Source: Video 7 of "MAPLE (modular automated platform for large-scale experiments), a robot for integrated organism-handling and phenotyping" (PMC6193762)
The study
The authors built a low-cost robot that handles and images small laboratory organisms, and tested it on common experiments in yeast, nematodes, slime mold, bumblebees and fruit flies.

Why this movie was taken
It is the slime mold demonstration (Physarum polycephalum). Excised pieces about 3 mm across, cut from an actively growing, oatmeal-fed plasmodium, were each placed on a dish of 2% agar in water and left about 12 h at 21°C before filming. The robot's camera travelled from dish to dish and photographed each once per minute (0.017 Hz) for 12 h at 21°C. The movie is a 3 x 3 composite, one dish per panel, nine plasmodia recorded in parallel. Images are greyscale with no fluorescent marker; no treatment differences between panels are described. No clock or scale bar is printed. The caption gives playback at 30 fps, but the file contains repeated frames, so the real time per file frame is uncertain.

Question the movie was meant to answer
How do the shape, extent and position of each plasmodium change over the recording, and how do the nine individuals compare?

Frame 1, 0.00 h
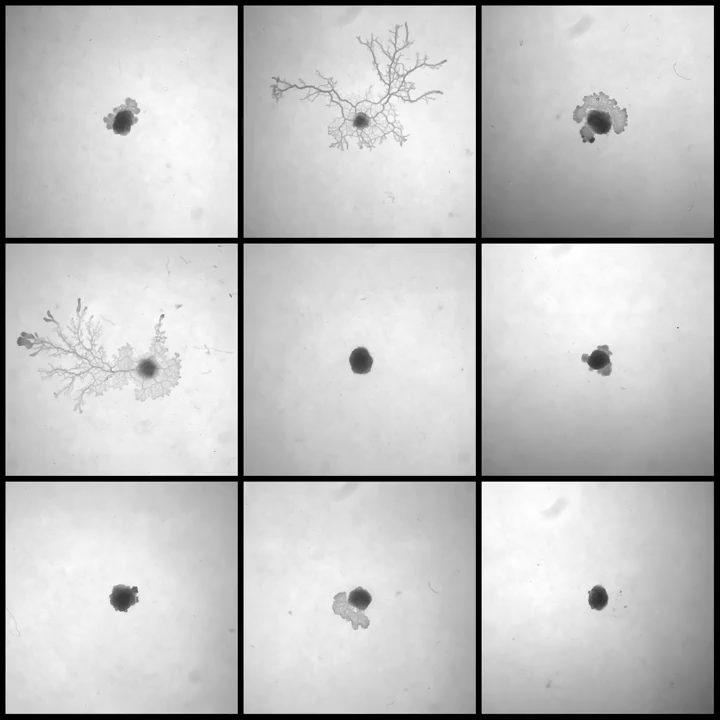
Each dish holds one *Physarum* plasmodium, a single giant cell in which many nuclei share one cytoplasm. In other work, actomyosin in its gel-like outer layer contracts rhythmically, with a period of about one to two minutes, and shuttles fluid endoplasm back and forth. Net flow toward softer margins pushes out fan-shaped fronts; behind them, well-used channels thicken into veins and others are resorbed. A cut piece must first reseal its membrane and rebuild this contractile organisation before it can migrate. Plain agar offers water but no food, so the recording probes how nine similar fragments leave the inoculum and explore.

After about 12 h on agar, the plasmodia are already at very different stages. Two have drawn much of their mass into branching vein networks, leaving a small dense core, and some branches end in thick, dark tips where cytoplasm has probably accumulated. Two others have spread thin, scalloped sheets around or to one side of the core, and two have only short lobes. The remaining three are still compact and dark because the cytoplasm is thick, though one has tiny marginal buds. Differences in wound recovery, nutritional state or starting mass could explain this spread, but a single frame cannot separate them.

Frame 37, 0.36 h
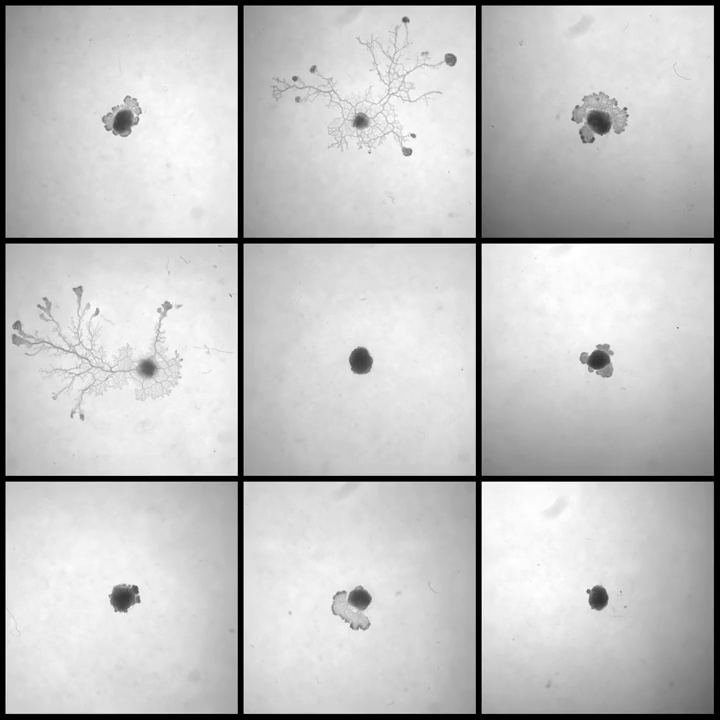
The most branched plasmodium (top centre) is pumping cytoplasm out of its veins into new growth fronts. Its network holds steady at first. Then dense round lobes swell from a few widely separated tips, with more following and the earliest growing largest, while many veins become thinner and paler and the core barely changes. With no food, this is probably redistribution of existing cytoplasm rather than growth: vein contraction raises the pressure, and endoplasm escapes where the cortex has locally softened. Near-simultaneous budding on distant branches fits pressure shared through the connected network, though a common internal timing signal could also explain it.

The other networked plasmodium (middle left) advances more steadily, its swollen tips spreading into small fans that leave stalk-like veins behind, with new fronts on other branches. Elsewhere, the top-left plasmodium extends lobes further around its core, and one compact piece (bottom right) swells the single tiny bud already present on its margin. The central piece remains unchanged, so the nine are still out of step.

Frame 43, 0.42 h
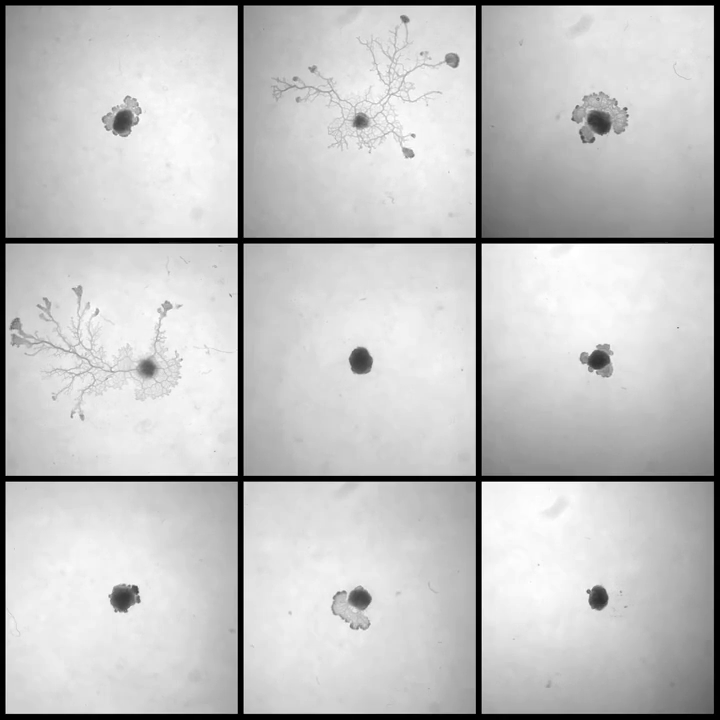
The top-centre plasmodium is starting to turn its swollen tips into spreading fronts. Its largest lobe becomes paler and edges outward, while the lower one loses its round outline and broadens away from its vein. The cytoplasm is probably thinning as it spreads over the agar, since a thinner layer absorbs less light. The small lobes on the opposite branches fade without enlarging much, so some of their contents may have flowed back into the veins and toward the larger fronts. That would be competition for a shared cytoplasm, but one phase of the contraction cycle could look the same over so few minutes.

In the middle-left plasmodium, the outermost fan creeps forward and divides more clearly into two lobes, as expected if its margin yields unevenly to internal pressure. The other seven hardly change, including the central piece. Over this interval, advance is clearest at fronts already fed by established veins.

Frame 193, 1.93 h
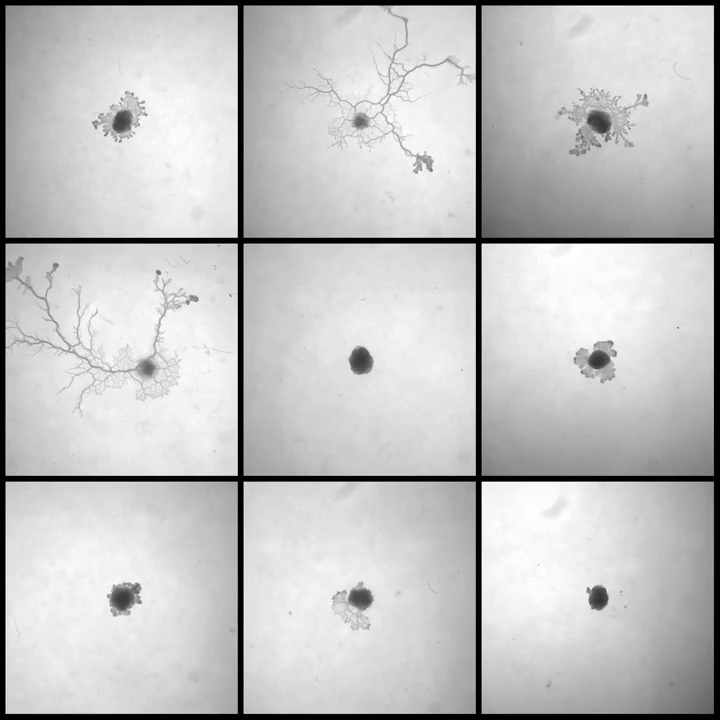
The two networked plasmodia are concentrating transport into a few trunk veins while their growth fronts take turns. In the top-centre cell, the two upper fronts run to the field edge, leaving thicker veins. The left-hand buds disappear and fine twigs are pruned, so their earlier fading was not just one contraction phase. The lower tip pales and stalls, then swells again and divides into lobes. At middle left, a minor tip becomes a leading front as its supply vein thickens. The right-hand fan collapses into veins before two dark tips re-form. These swings last tens of minutes, so slow shifts in net flow probably drive them. In other work, flow shear feeds back on vein radius, but similar shear can let one vein widen and another shrink; local pressure and a vein's resistance relative to the whole network decide its fate (PMC10234634).

The top-right sheet breaks into fingers and perforated mesh, and top left grows marginal knobs, perhaps early stages of the same reorganisation. The middle-right lobes enlarge, while the bottom-centre sheet becomes more net-like without much advance. The central piece puts out a slight bulge at one margin by 0.6 h and then stalls.

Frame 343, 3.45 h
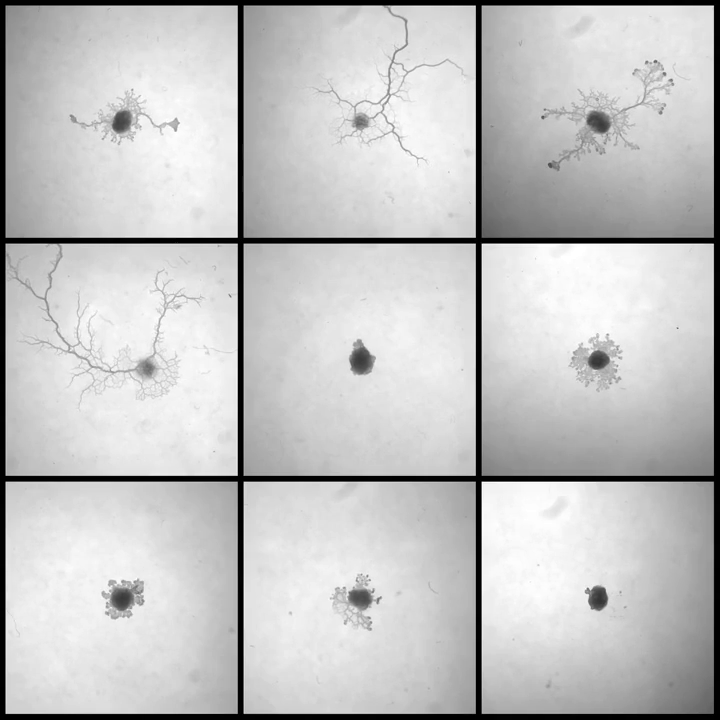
The two networked plasmodia are abandoning most of their visible fronts and probably committing cytoplasm to a few leading routes. In the top-centre cell, the swollen lower lobes drain to bare twigs within about an hour, side branches shorten, and the upper trunk thickens toward the field edge. At middle left, the right-hand tips empty and a left branch retracts as the former minor front exits along a thick vein. The receiving fronts are now out of view, so this transfer is inferred.

Top left supports the earlier guess about marginal knobs: two on opposite sides become stalked fans while the rest thin, as if flow reinforces early leads. Top right extends long veined arms, its largest fan splitting into dark tips. Middle right spreads around its core and breaks into knobs, following a similar sequence later. Bottom centre adds buds, bottom left enlarges its lobes, and bottom right barely changes. In the central piece, the small bulge that had stalled at one margin starts to grow from about 2.5 h and spreads into a lobe, so it was delayed rather than dead.

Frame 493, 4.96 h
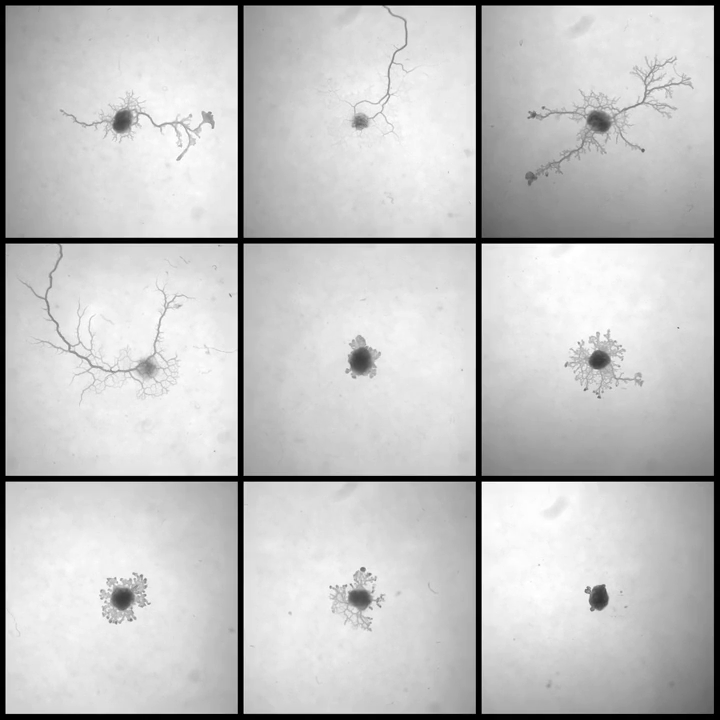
The top-centre plasmodium has almost completed its commitment to one route: its side branches fade and shorten progressively, leaving little more than the core and one trunk leaving the field. Their cytoplasm has probably drained into that trunk. Faint traces remain, either nearly empty veins or deposited slime. In other work, such slime marks explored ground that foraging *Physarum* often avoids, although plasmodia alone on plain agar showed no measurable avoidance (PMC6817824). At middle left, one of the two exiting branches withdraws while the other trunk stays thick, a slower version of the same pruning.

At top left, the right-hand front forks repeatedly and its swollen tips alternate as it advances, while the opposite fan shrinks to a bare vein. This supports reinforcement of early leads, but top right shows that a lead can be lost: its largest fan swells at the edge, then empties to twigs as tips on other arms darken.

Middle right breaks its radial symmetry when one knob becomes a stalked fan. Bottom left's lobes split into knobbed fingers, the central piece lobes around its margin, and bottom right only slightly enlarges its buds.

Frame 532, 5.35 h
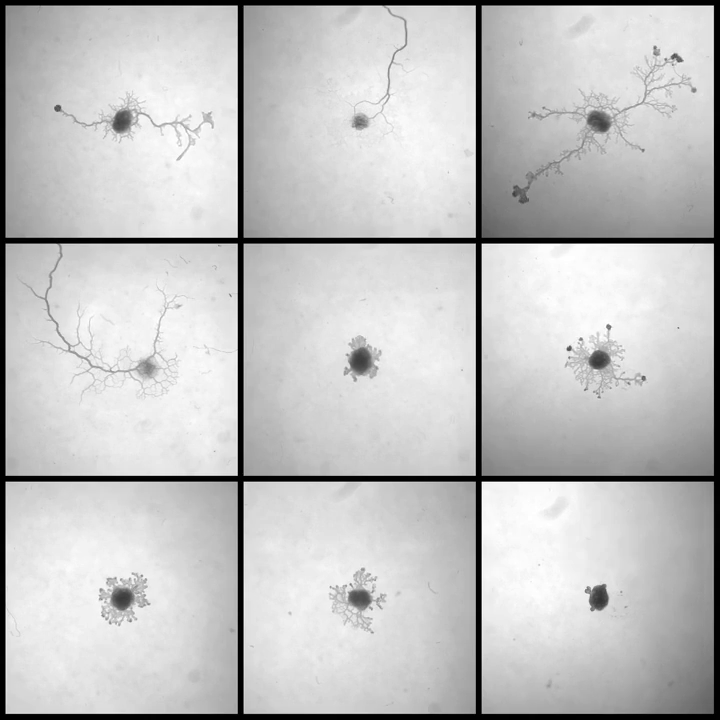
Emptied veins turn out to be reusable: several plasmodia are sending cytoplasm back into branches that looked abandoned. At top left, the bare left vein suddenly swells into a dense round bud as the opposite front pales and stalls. At top right, the drained twigs refill at scattered tips, so my earlier reading of a lost lead was premature. Early leads are therefore only provisional while a vein remains open.

In the top-right cell's lower arm, a dark bud breaks from the old fan's margin, extends, then splits into lobes within about 15 minutes, leaving the fan pale behind it. A local cortical yield followed by rapid endoplasm inflow probably explains this stepwise advance. Middle right puts out a bud at its upper margin, then others on the left and at its stalked fan, so its polarity is not settled.

Top centre keeps losing side twigs and middle left holds its trunk. The central piece's lobes broaden slightly, and the bottom row barely changes.

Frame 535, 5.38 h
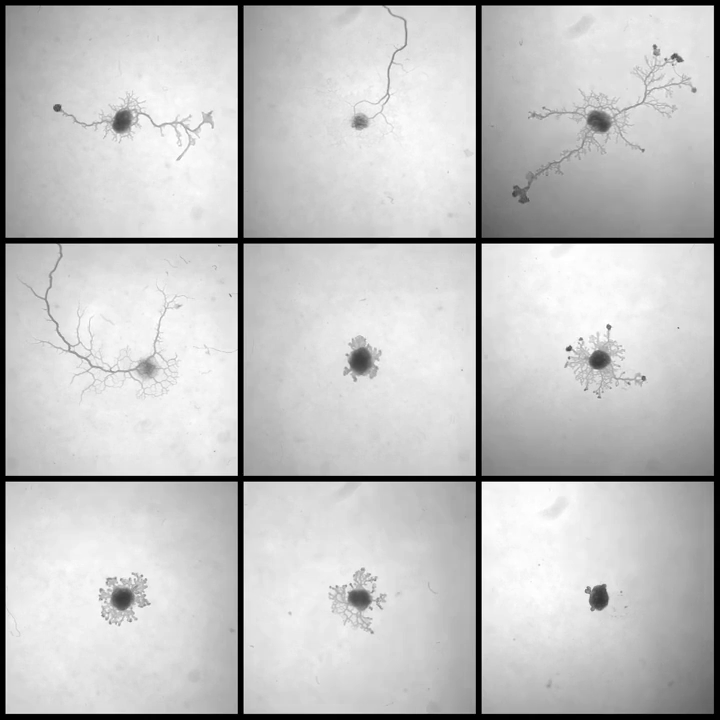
Three plasmodia are still pushing endoplasm into their newest buds, even over these roughly two minutes. The refilled left bud of the top-left cell keeps swelling, so the vein behind it is clearly open and delivering. The dark lobes on the top-right cell's lower arm also gain a little as they separate. At middle right, the left bud enlarges while the upper bud, which led some minutes earlier, goes on shrinking; because both draw on one vein network, endoplasm is probably passing from one to the other, though separate local yielding and relaxation could look the same. None of its buds has yet won out. The trunks at top centre and middle left, the central piece and the bottom row change little.

The interval is only about one or two contraction cycles as known from other work, so inflow is clearly outpacing any backflow at the youngest buds, where the cortex has probably only just yielded. One image per minute is too sparse to resolve the rhythm itself, and repeated frames may make the real interval shorter.

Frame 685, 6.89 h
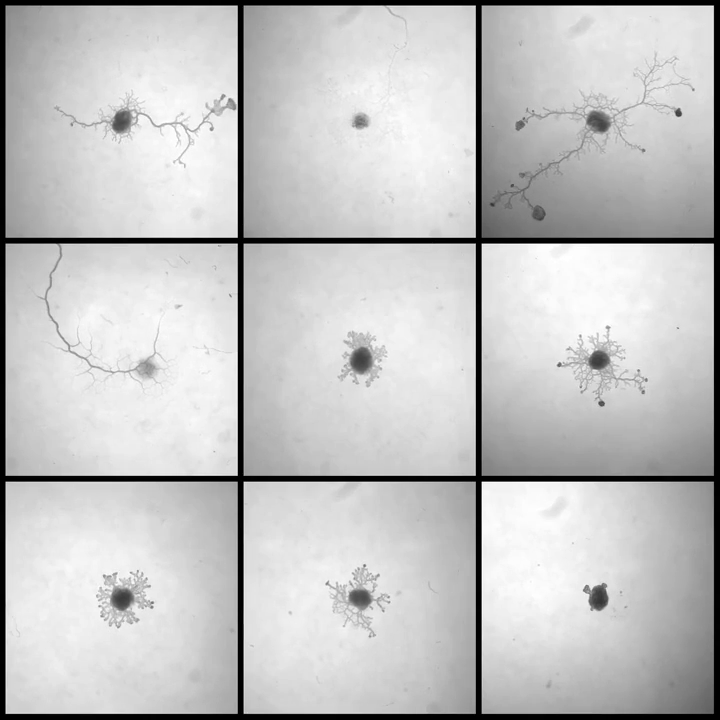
The top-centre plasmodium is completing its departure. Its trunk detaches from the core by about 6.1 h, then empties from that end outward, leaving a faint trace. The rear has probably contracted and its endoplasm drained toward the unseen front. The core, which lost about a third of its darkness during the first five hours, no longer pales as the trunk pulls away. Its mobile cytoplasm had therefore probably already left, and what stays may be mainly inoculum residue and slime, although a stranded living fragment is possible. Middle left sheds its fine basal network and thins its right branch but keeps its trunk, and its core pales too, the same sequence at a slower pace.

Less committed cells keep redistributing cytoplasm. At top left, the refilled left bud drains, the right arm's lower fork buds, then its upper fork overtakes and spreads toward the field edge. At top right, the upper fan empties while a lower-arm tip balloons and new buds appear on other arms. Dominance also rotates among middle right's tips and, more weakly, bottom centre's. The central piece's lobes divide into fronds; bottom left and bottom right advance little.

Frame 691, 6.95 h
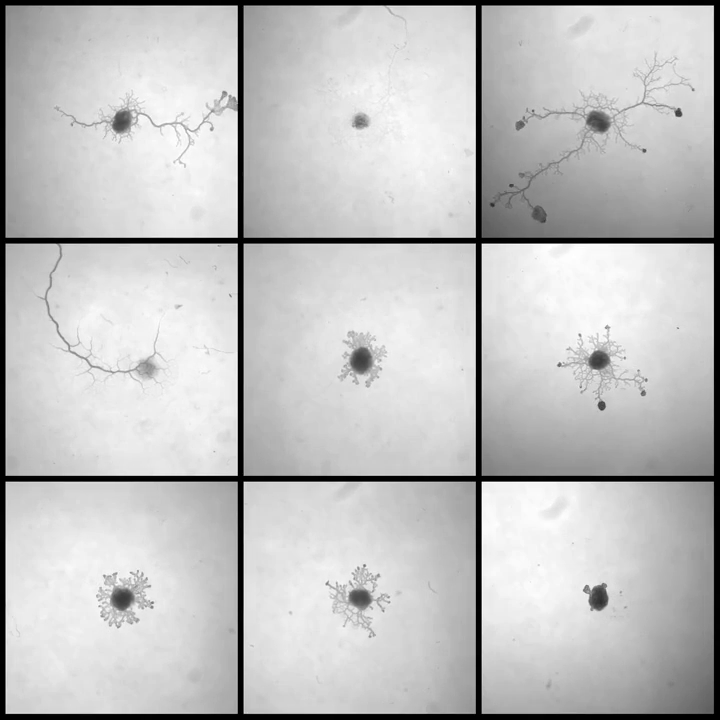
The middle-right plasmodium is pumping endoplasm into one tip faster than that tip can spread. Over about four minutes its lower bud swells steadily outward while staying uniformly dark, so it is gaining cytoplasm rather than just flattening. A small tip on the right-hand stalked branch also thickens slightly, and no other tip visibly empties. The supply is therefore probably drawn in small amounts from many veins or the core. The lower tip leads for now, but earlier reversals make that provisional.

The top-right cell's ballooned tip on its lower arm lengthens away from its vein, and a dense patch gathers at its outer margin while the rest stays paler. This resembles the bud that earlier broke from a fan on the same arm, and supports local cortical yielding followed by inflow. The tip of its short lower-right branch also darkens.

At top left, the leading fan pushes farther to the field edge. The other six show no clear change.

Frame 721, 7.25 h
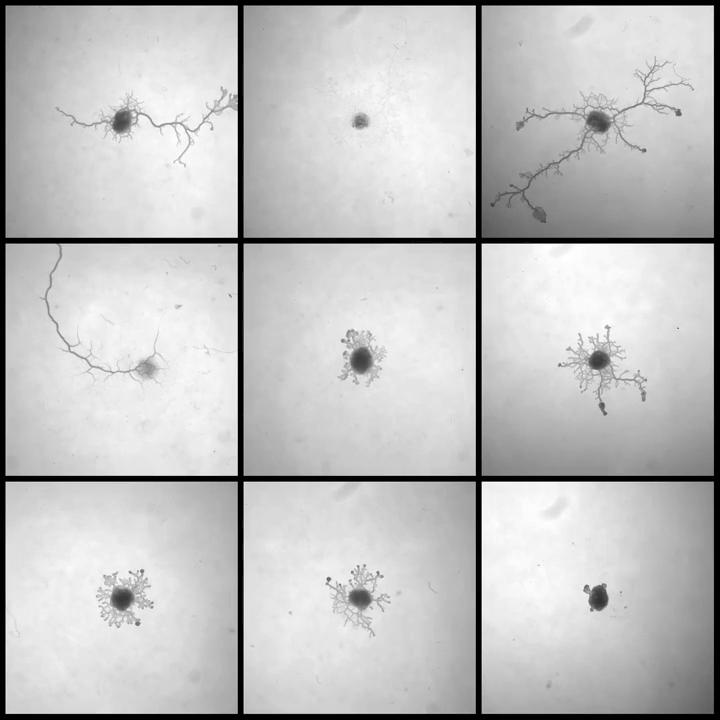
The top-right plasmodium is drawing cytoplasm back from its fronts into its transport veins. The lower arm's trunk thickens and darkens progressively along its length, while the ballooned tip stalls, pales and loses its dense outer patch, and tips on other arms shrink or fade. Shared relaxation of vein walls, letting endoplasm flow back from many tips, would explain this. The patch I read as inflow before a new bud did not become one.

Middle right does make that step: its lower bud's outer margin yields into a narrow dense tip, leaving paler cytoplasm behind, and the right-hand stalked tip extends similarly.

The less extended cells are beginning to favour particular fronds. Dense buds swell on the central piece's upper-left fronds, on two separated fronds at bottom left, and at bottom centre's upper left as its lower tip pales. These leads remain provisional.

Top left's leading fan thins into finger-like veins. Top centre's remaining trunk leaves view; middle left keeps its trunk, and bottom right's buds barely enlarge.

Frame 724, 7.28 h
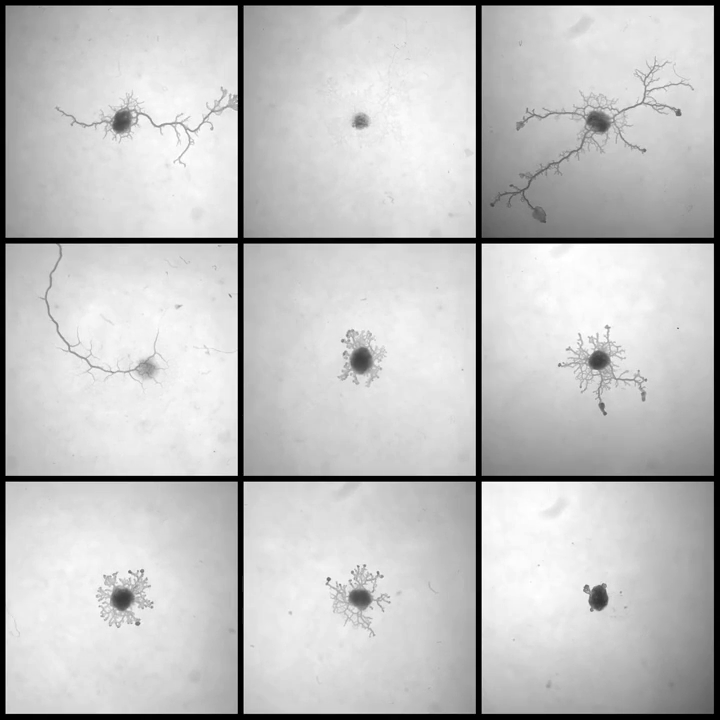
Several plasmodia are in the ebb of their cycle: their fronts lose a little cytoplasm over these roughly two minutes while their veins stay full. In the top-right cell, the ballooned tip pales further as the lower arm's trunk stays thick and dark, so endoplasm has not returned to that tip and is probably still leaving it. A fast contraction phase should have begun to reverse by now, so the continued loss favours a slower shift in net flow, although sampling once a minute, with possible repeated frames, keeps that weak.

At middle right, the narrow dense tip on the lower bud stops lengthening and the bud shrinks slightly, which fits stepwise advance: the cortex yields, then probably re-stiffens before yielding again. The favoured upper-left buds of the central and bottom-centre cells also fade a little, so those leads are already weakening rather than being held. No front clearly advances in any dish.

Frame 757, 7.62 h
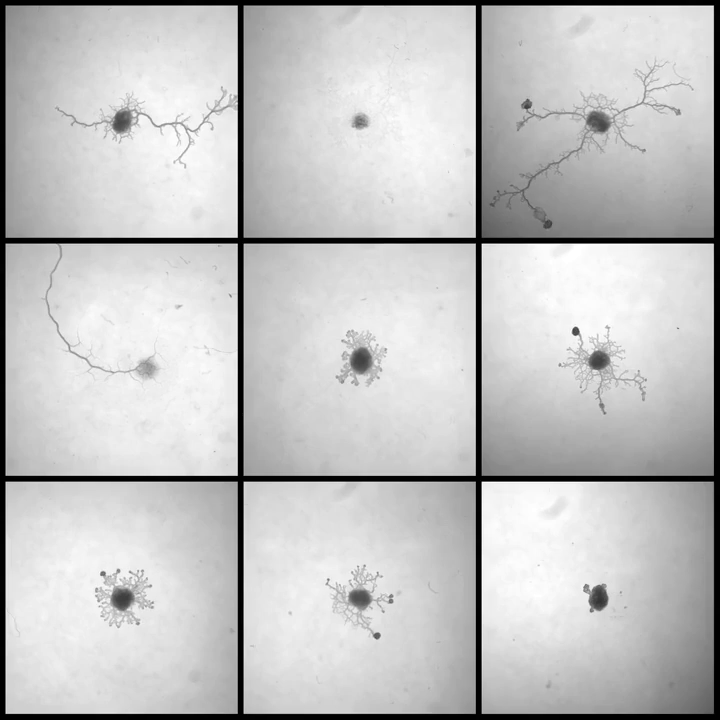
The top-right plasmodium is releasing the cytoplasm held in its veins into new fronts. After a quiet first ten minutes or so, a bud breaks from the left arm and swells within minutes, then another emerges from the ballooned tip's outer margin. The old balloon pales and the lower trunk thins, which suggests that vein contraction drove endoplasm through newly yielding cortex. My statement that the dense margin did not become a bud was premature; its advance was delayed.

Leads also switch in the less extended cells. Middle right's lower bud shrinks as a fresh upper-left tip balloons, and bottom centre's upper-left bud pales while its lower and right tips fill. Bottom left favours an upper-left frond, and the central piece darkens lower fronds as the upper ones fade. Separate dishes cannot share pressure, so this near-synchrony is either coincidence or a common environmental cue.

Middle left's right-hand branch fades further while its trunk persists. Top left and bottom right change little.

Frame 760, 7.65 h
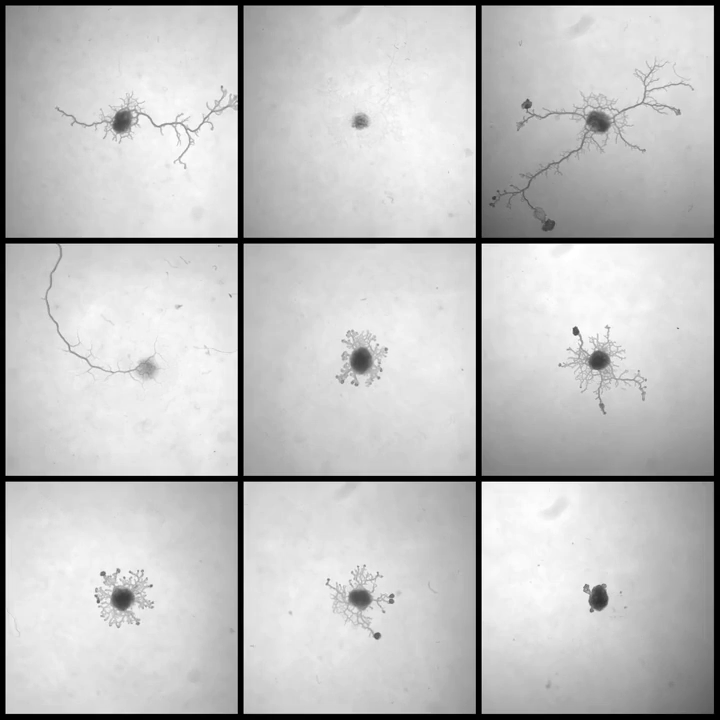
The top-right plasmodium is still feeding the new bud on its lower arm, and the bud is changing from a round bulge into a lobed front. Over about two minutes it broadens steadily while staying dark, so it is gaining cytoplasm rather than only flattening. Its outline turns scalloped, probably because the cortex yields at several points. A small tip on a neighbouring branch of the same arm also darkens, as expected if both share pressure through the trunk. The left arm's bud, by contrast, becomes slightly more irregular without clear growth.

Middle right's upper-left balloon moves the other way: it narrows while its stalk looks a little thicker and darker, so some endoplasm has probably flowed back into the vein. One contraction phase could explain that, so its lead is not yet lost. At bottom left, a left-hand frond darkens, adding a rival to the favoured upper-left one.

The other six show no clear redistribution.

